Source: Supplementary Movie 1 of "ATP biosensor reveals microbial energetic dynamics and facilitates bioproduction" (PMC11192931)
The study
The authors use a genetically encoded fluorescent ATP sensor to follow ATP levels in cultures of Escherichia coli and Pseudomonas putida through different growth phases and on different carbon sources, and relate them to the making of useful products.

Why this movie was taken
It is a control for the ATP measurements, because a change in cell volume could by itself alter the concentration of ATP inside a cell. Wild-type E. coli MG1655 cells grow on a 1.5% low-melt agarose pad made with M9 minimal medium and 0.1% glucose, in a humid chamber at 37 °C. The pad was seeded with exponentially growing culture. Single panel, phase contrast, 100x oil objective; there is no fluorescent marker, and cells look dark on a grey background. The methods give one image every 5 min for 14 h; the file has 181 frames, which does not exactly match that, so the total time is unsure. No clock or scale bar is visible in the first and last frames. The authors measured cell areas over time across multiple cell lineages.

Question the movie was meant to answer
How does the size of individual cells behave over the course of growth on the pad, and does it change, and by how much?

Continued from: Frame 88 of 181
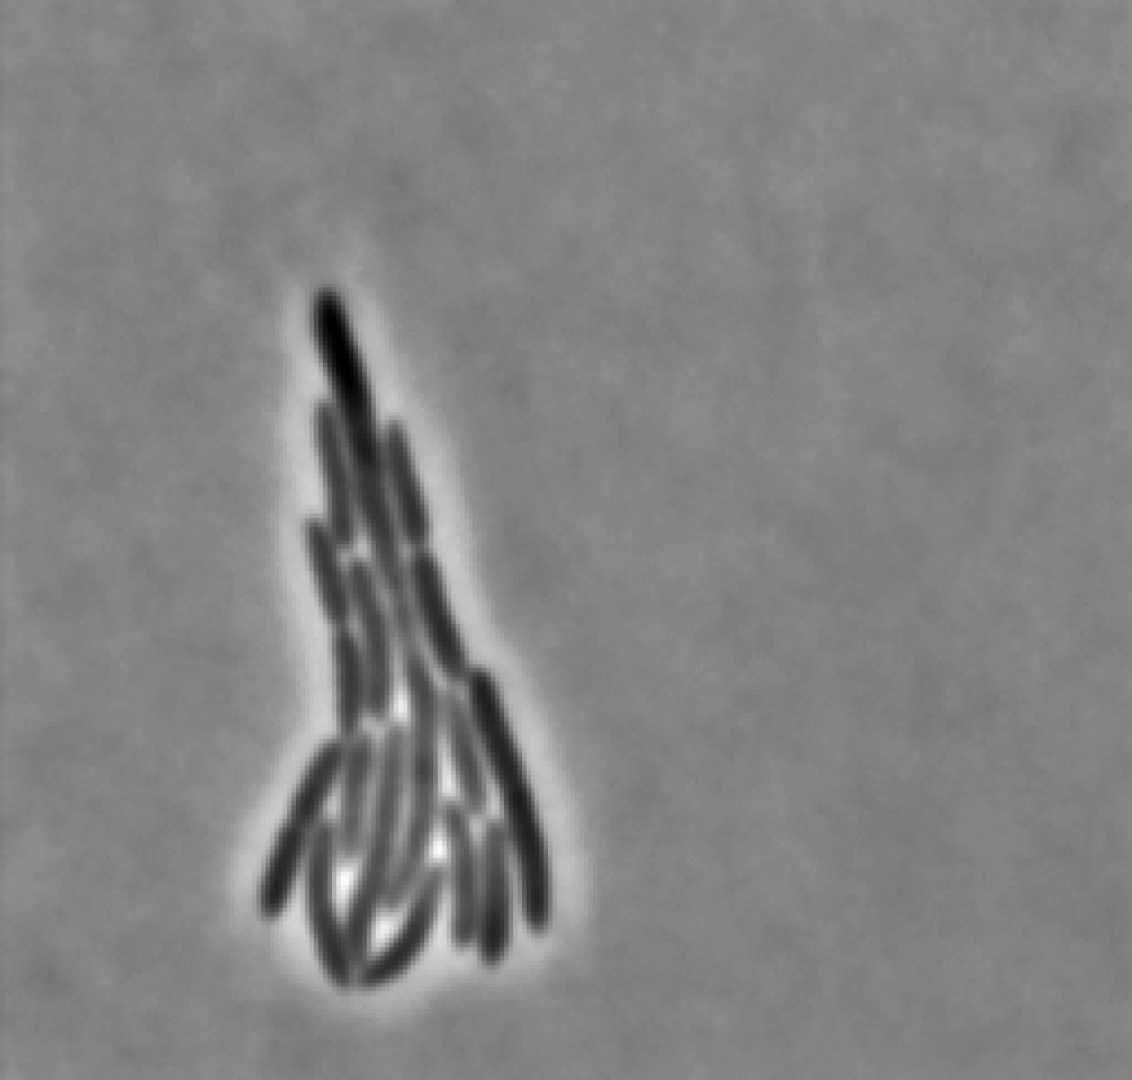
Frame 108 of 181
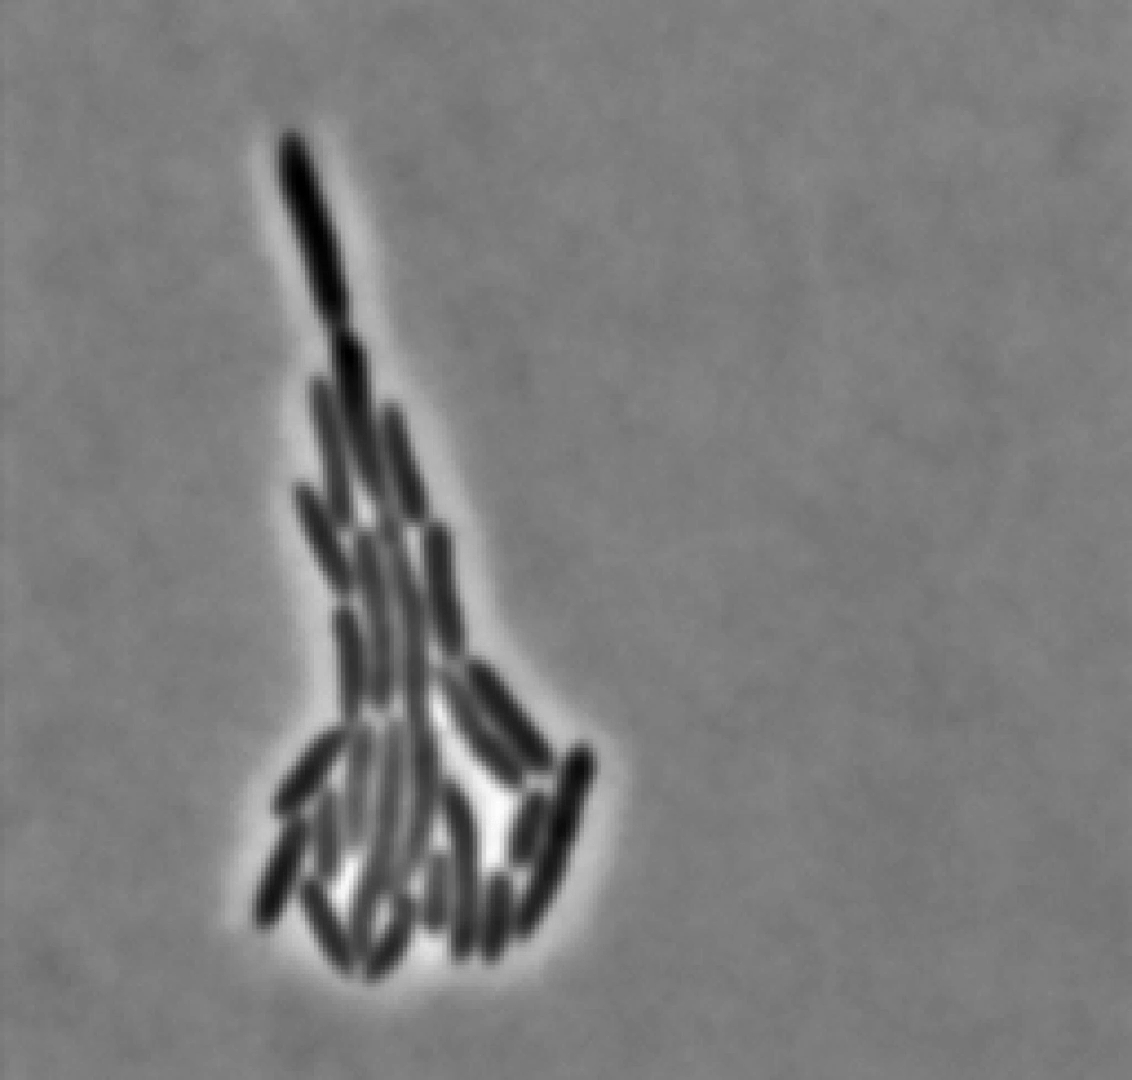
Cell elongation is slowing while division continues, so individual cells are now becoming shorter. Six divisions show by frame 108, taking the colony from about eighteen cells to about twenty-four. The two long flank rods split by 91, the tip rod around 99–101, and three lower cells between 95 and 105. Several daughters near the base are about a third shorter than the founders at birth and have hardly lengthened. Most upper flank cells grow by a tenth or less over 20 frames, longer than some earlier full cycles. This looks like reductive division, in which septation outlasts growth, as in *E. coli* entering stationary phase [PMC12706056]. Declining glucose or oxygen, or drying, are possible causes, but few cells are here; neighbouring colonies could contribute.

Growth is uneven: the outer lower-flank daughter lengthens by about a quarter, and the central chain, its base in place, pushes its tip out steadily until 107, lengthening by roughly a fifth. It is therefore probably elongating as a filament or a row of long cells. Between 107 and 108 the lower flank suddenly buckles outward, opening a gap, and the tip draws back slightly in that frame. Release of compression stored in end-to-end cells could explain both.

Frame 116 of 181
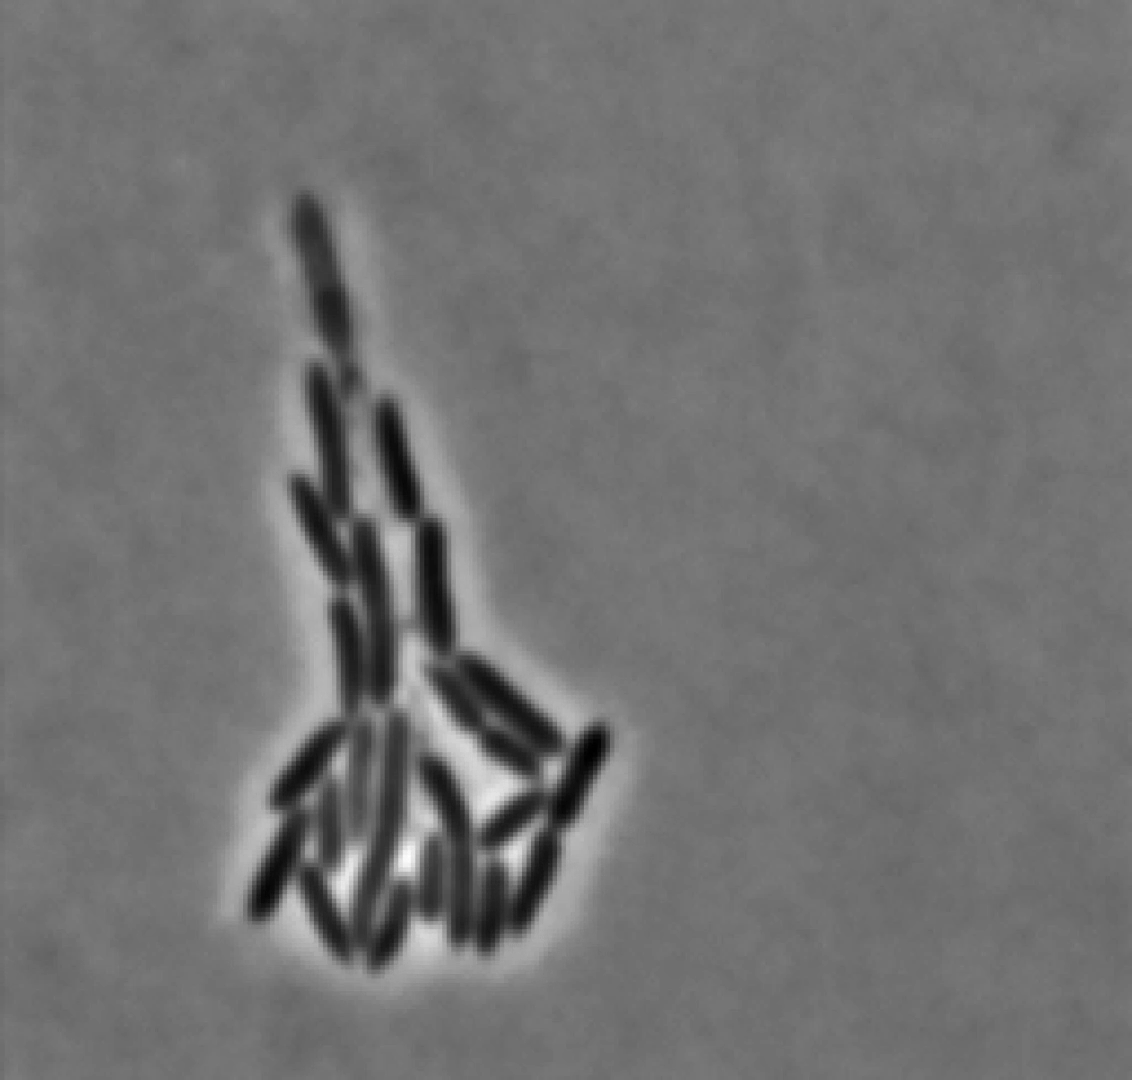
The central chain running from the protruding tip into the bundle is probably lysing in steps, while the other cells stay intact. Its tip keeps drawing back, and at frame 110 the tip segment alone loses about half its phase density, with a sharp boundary at the junction below it. Its edges stay as crisp as before, so defocus is an unlikely cause. At 111 most of that density is back, while the chain's inner rod pales. One guess is that cytoplasm flowed outward through an incompletely closed septum; a leaking cell could not refill itself. At 113 the inner rod and the segment above it abruptly become faint remnants and the tip pales again. By then the chain is about a tenth shorter than at its greatest reach, which fits falling turgor relaxing the stretched wall. The trigger is not visible.

Upper survivors barely lengthen, but the outer and bent rods beside the open gap still grow by about a tenth. The long outer rod on the buckled flank splits by about 112 and a nearby inner rod constricts by 113, continuing reductive division. The neighbours' darker look after 113 probably reflects lost halo overlap, not added mass.

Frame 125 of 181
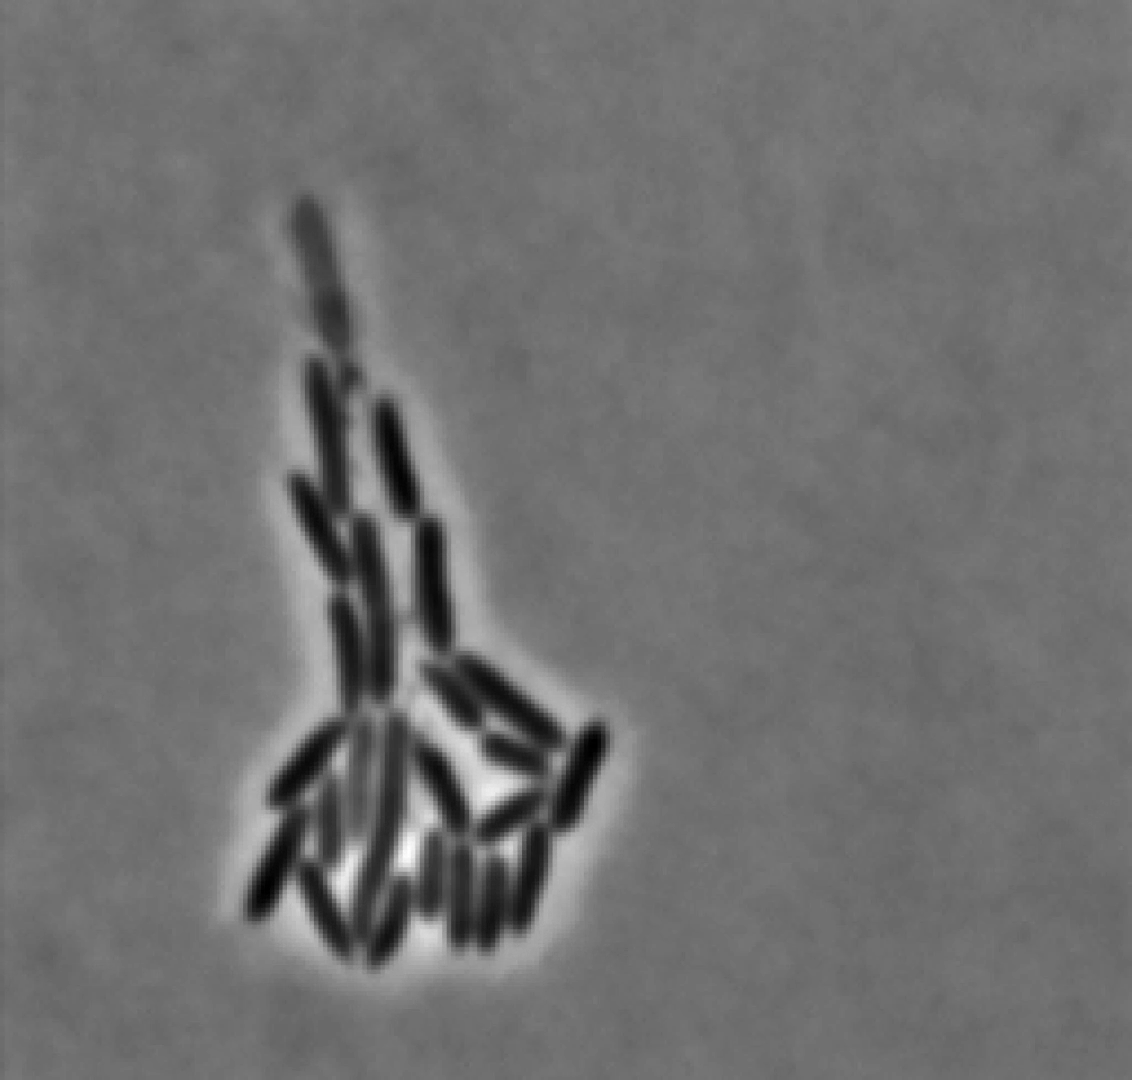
Division is now partitioning existing biomass with almost no added growth. The inner rod beside the buckled flank finishes separating by about frame 121, and its daughters hinge apart. The long bent rod near the colony base also splits between about 117 and 121. In each case the daughters' combined length roughly matches the mother's, and the first pair are among the shortest cells here. Septa already under way were probably completed after side-wall growth nearly stopped, which strengthens the case for reductive division. Average cell size falls, but septation shares out volume and ATP together, so it need not change ATP concentration.

The other survivors, roughly two dozen intact cells in all, barely lengthen or move. Small rotations near the base probably follow from the divisions.

The tip of the lysed chain keeps paling without much further shortening, including its darker base segment. This fits slow leakage of the remaining cytoplasm from a largely intact peptidoglycan sacculus, and its neighbours show no matching loss of density.

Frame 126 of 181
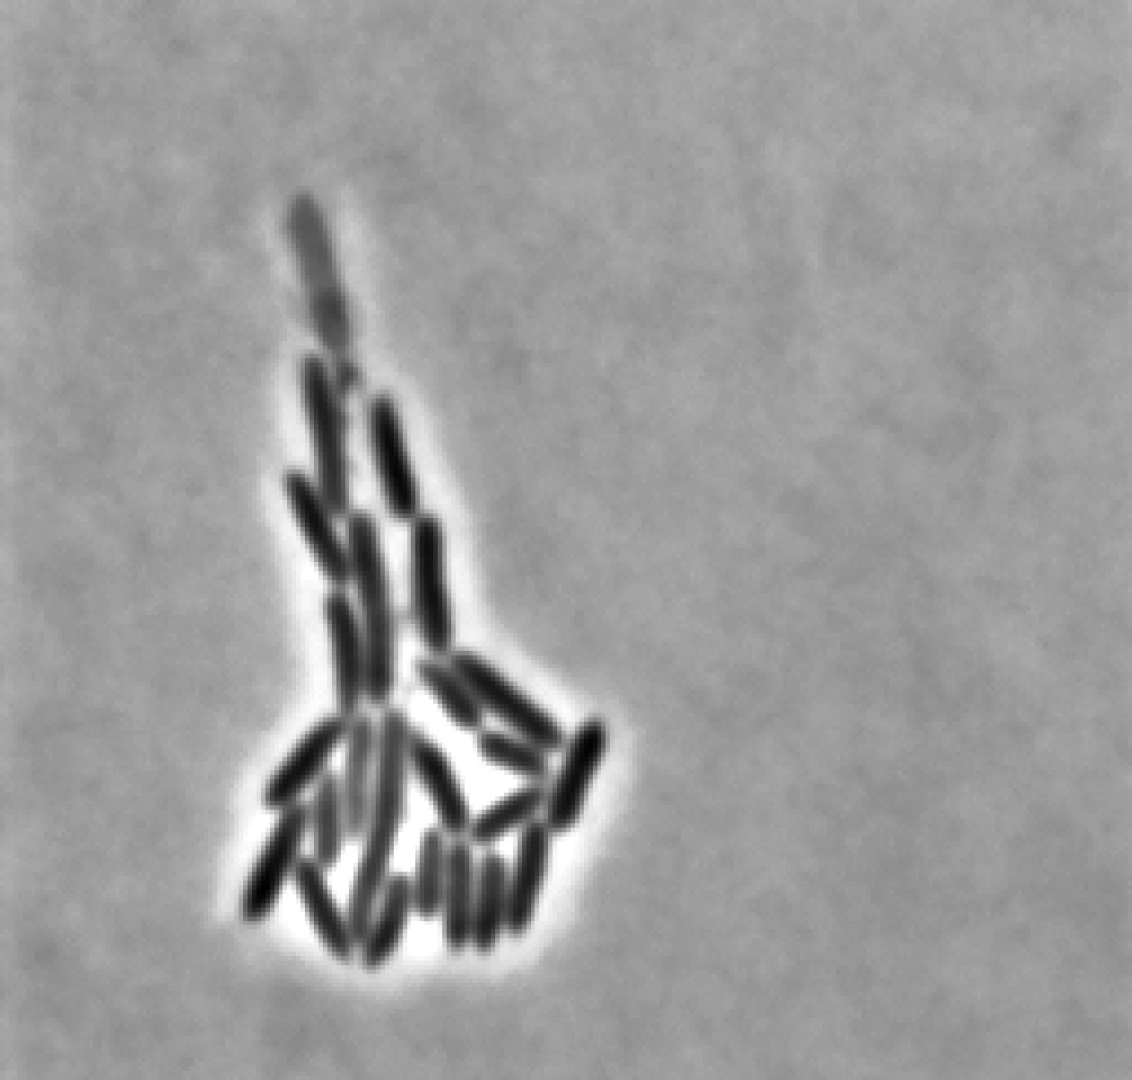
The colony did not visibly change over this single frame. The roughly two dozen intact cells keep their lengths, widths, junctions and contacts, with no new constriction, separation or lysis. This is compatible with the strong slowing of elongation already described, but it adds little to it. Even at the earlier fast pace a cell lengthened by only about 3–4% per frame, which is hard to see here.

The background brightens along with the cells and their halos, so this is a change in illumination or display, not loss of cytoplasm. The paler inner rods near the base should therefore not be read as starting to leak, and a fixed brightness threshold could give a false step in cell area here.

The lysed tip chain keeps its outline and stays much paler than its neighbours, as expected if its peptidoglycan sacculus still holds its shape after turgor is lost.

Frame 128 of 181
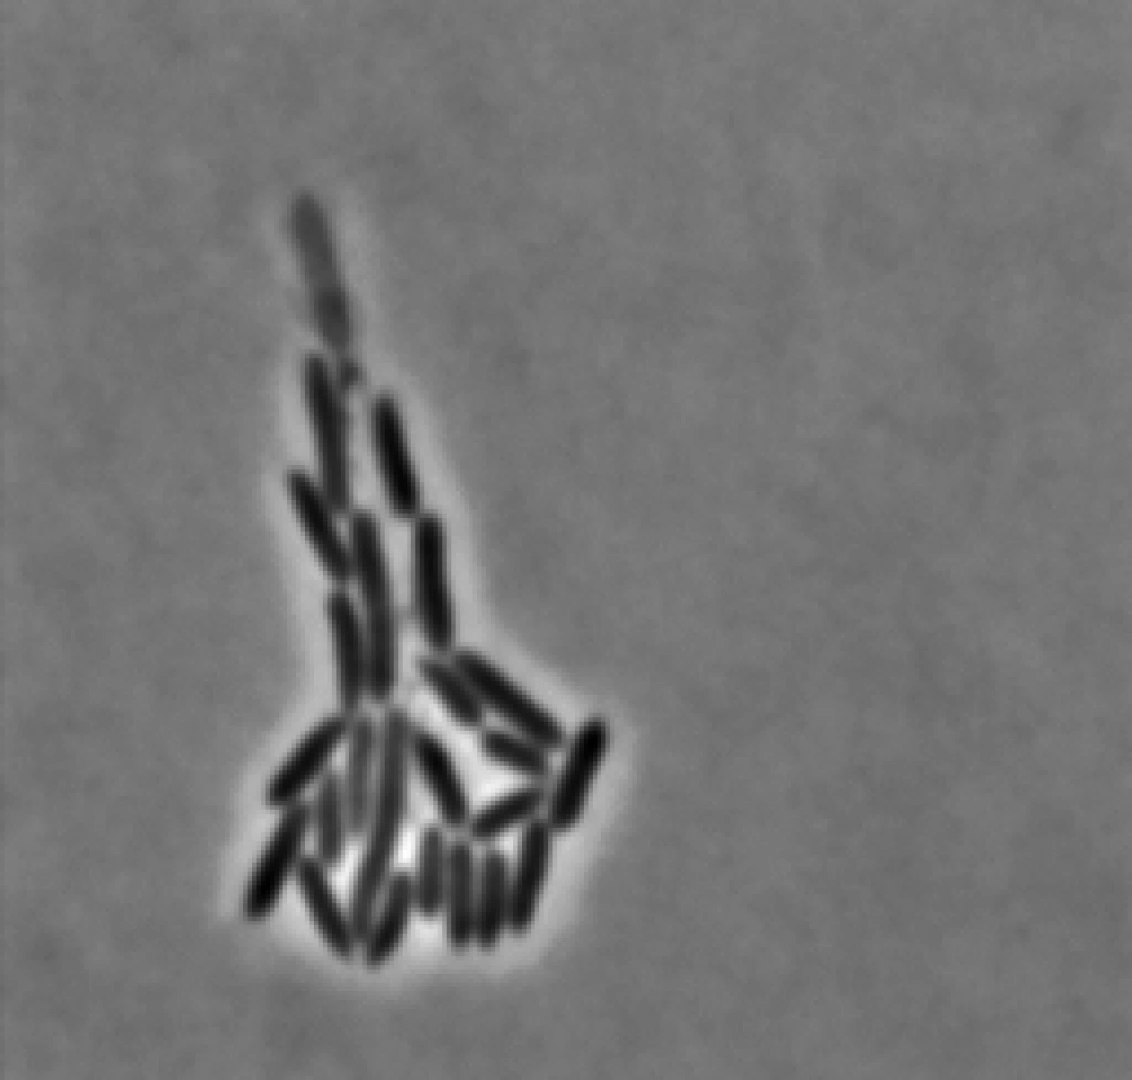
The surviving cells show no visible elongation, new constriction, separation or further lysis over these two frames. The interval is too short to tell full arrest from very slow growth. The packing is not quite frozen: short rods bounding the gap behind the buckled flank pivot by a few degrees, probably as recently separated sisters relax at their new poles or are nudged by slow growth. The gap itself stays open.

Cells, halos and background all darken together at frame 128, so this is a display or illumination shift, not denser cytoplasm. The two paler inner rods near the base do not visibly pale further relative to their neighbours, so nothing suggests active leakage over this interval.

Cell size is still very uneven: one long, curved inner rod is well over twice the length of the shortest cells beside it and shows no clear septum. It has not lengthened for many frames. It may be a cell that stopped before dividing, or two cells whose junction is hidden by halos.

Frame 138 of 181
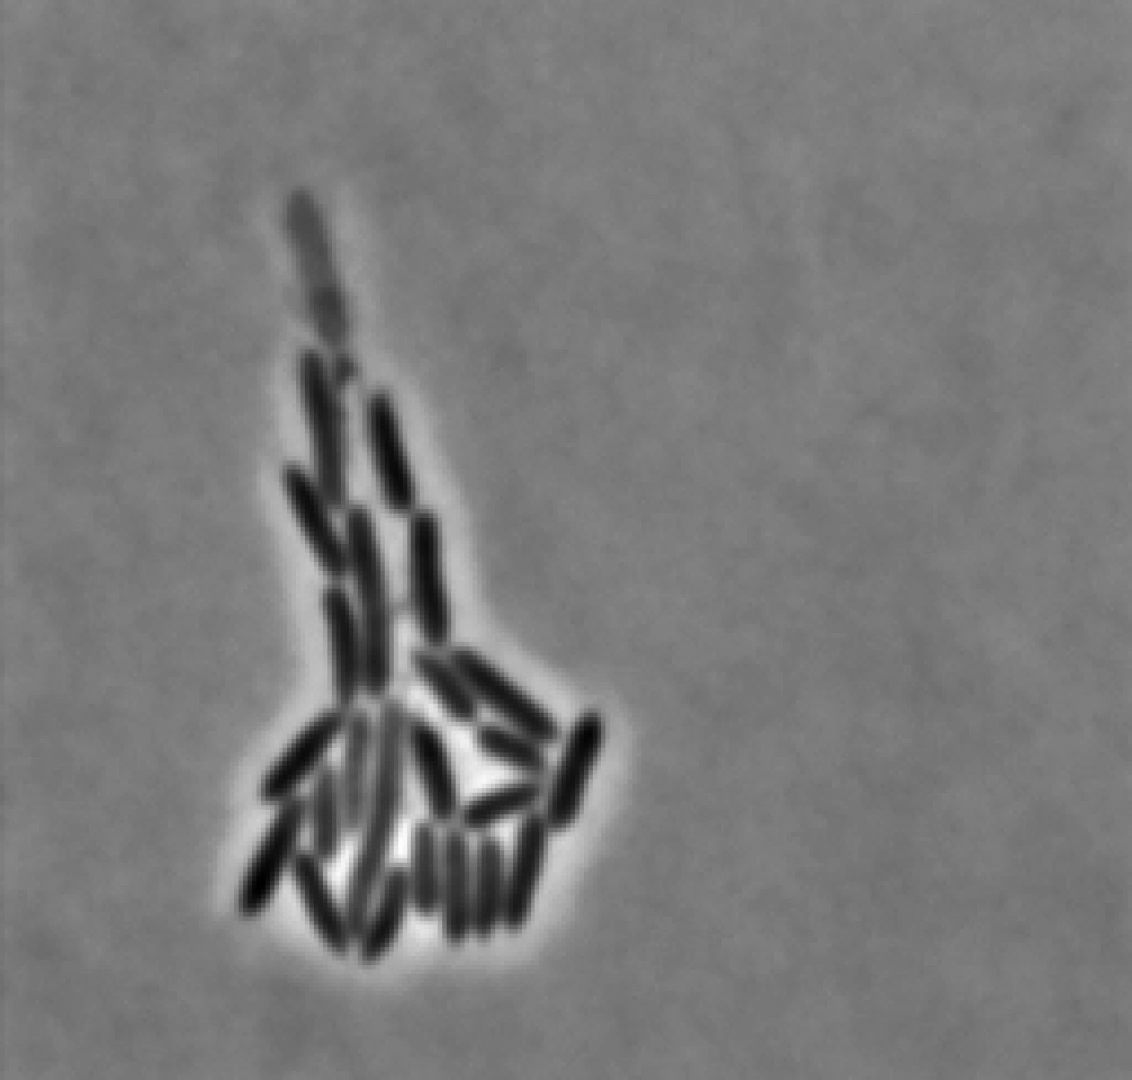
The survivors now fall into two groups: rods around the base and open gap still elongate very slowly, while rods along the upper bundle have stopped. Over ten frames the base rods lengthen by about 2–3%, some by 3–5%, at unchanged width. This is more than ten times slower than in the growth phase. The upper rods stay the same or shorten by about 1%, so a general focus or scale change is an unlikely explanation. Two rods bounding the gap also turn by 8–9°, so beneath the small shift of the whole colony, cells still rearrange, probably pushed by this residual growth.

No rod newly constricts, separates or lyses, and the long curved inner rod shows no septum, so late septation has probably stopped. That rod does not grow, and its upper half is slightly paler than before. Slow loss of cytoplasmic density is possible, although halo from a neighbour swinging alongside could contribute.

Most survivors keep steady outlines and phase density, so probably their envelopes and turgor. A large ATP change in this state could not easily be blamed on volume. The lysed chain keeps its outline.

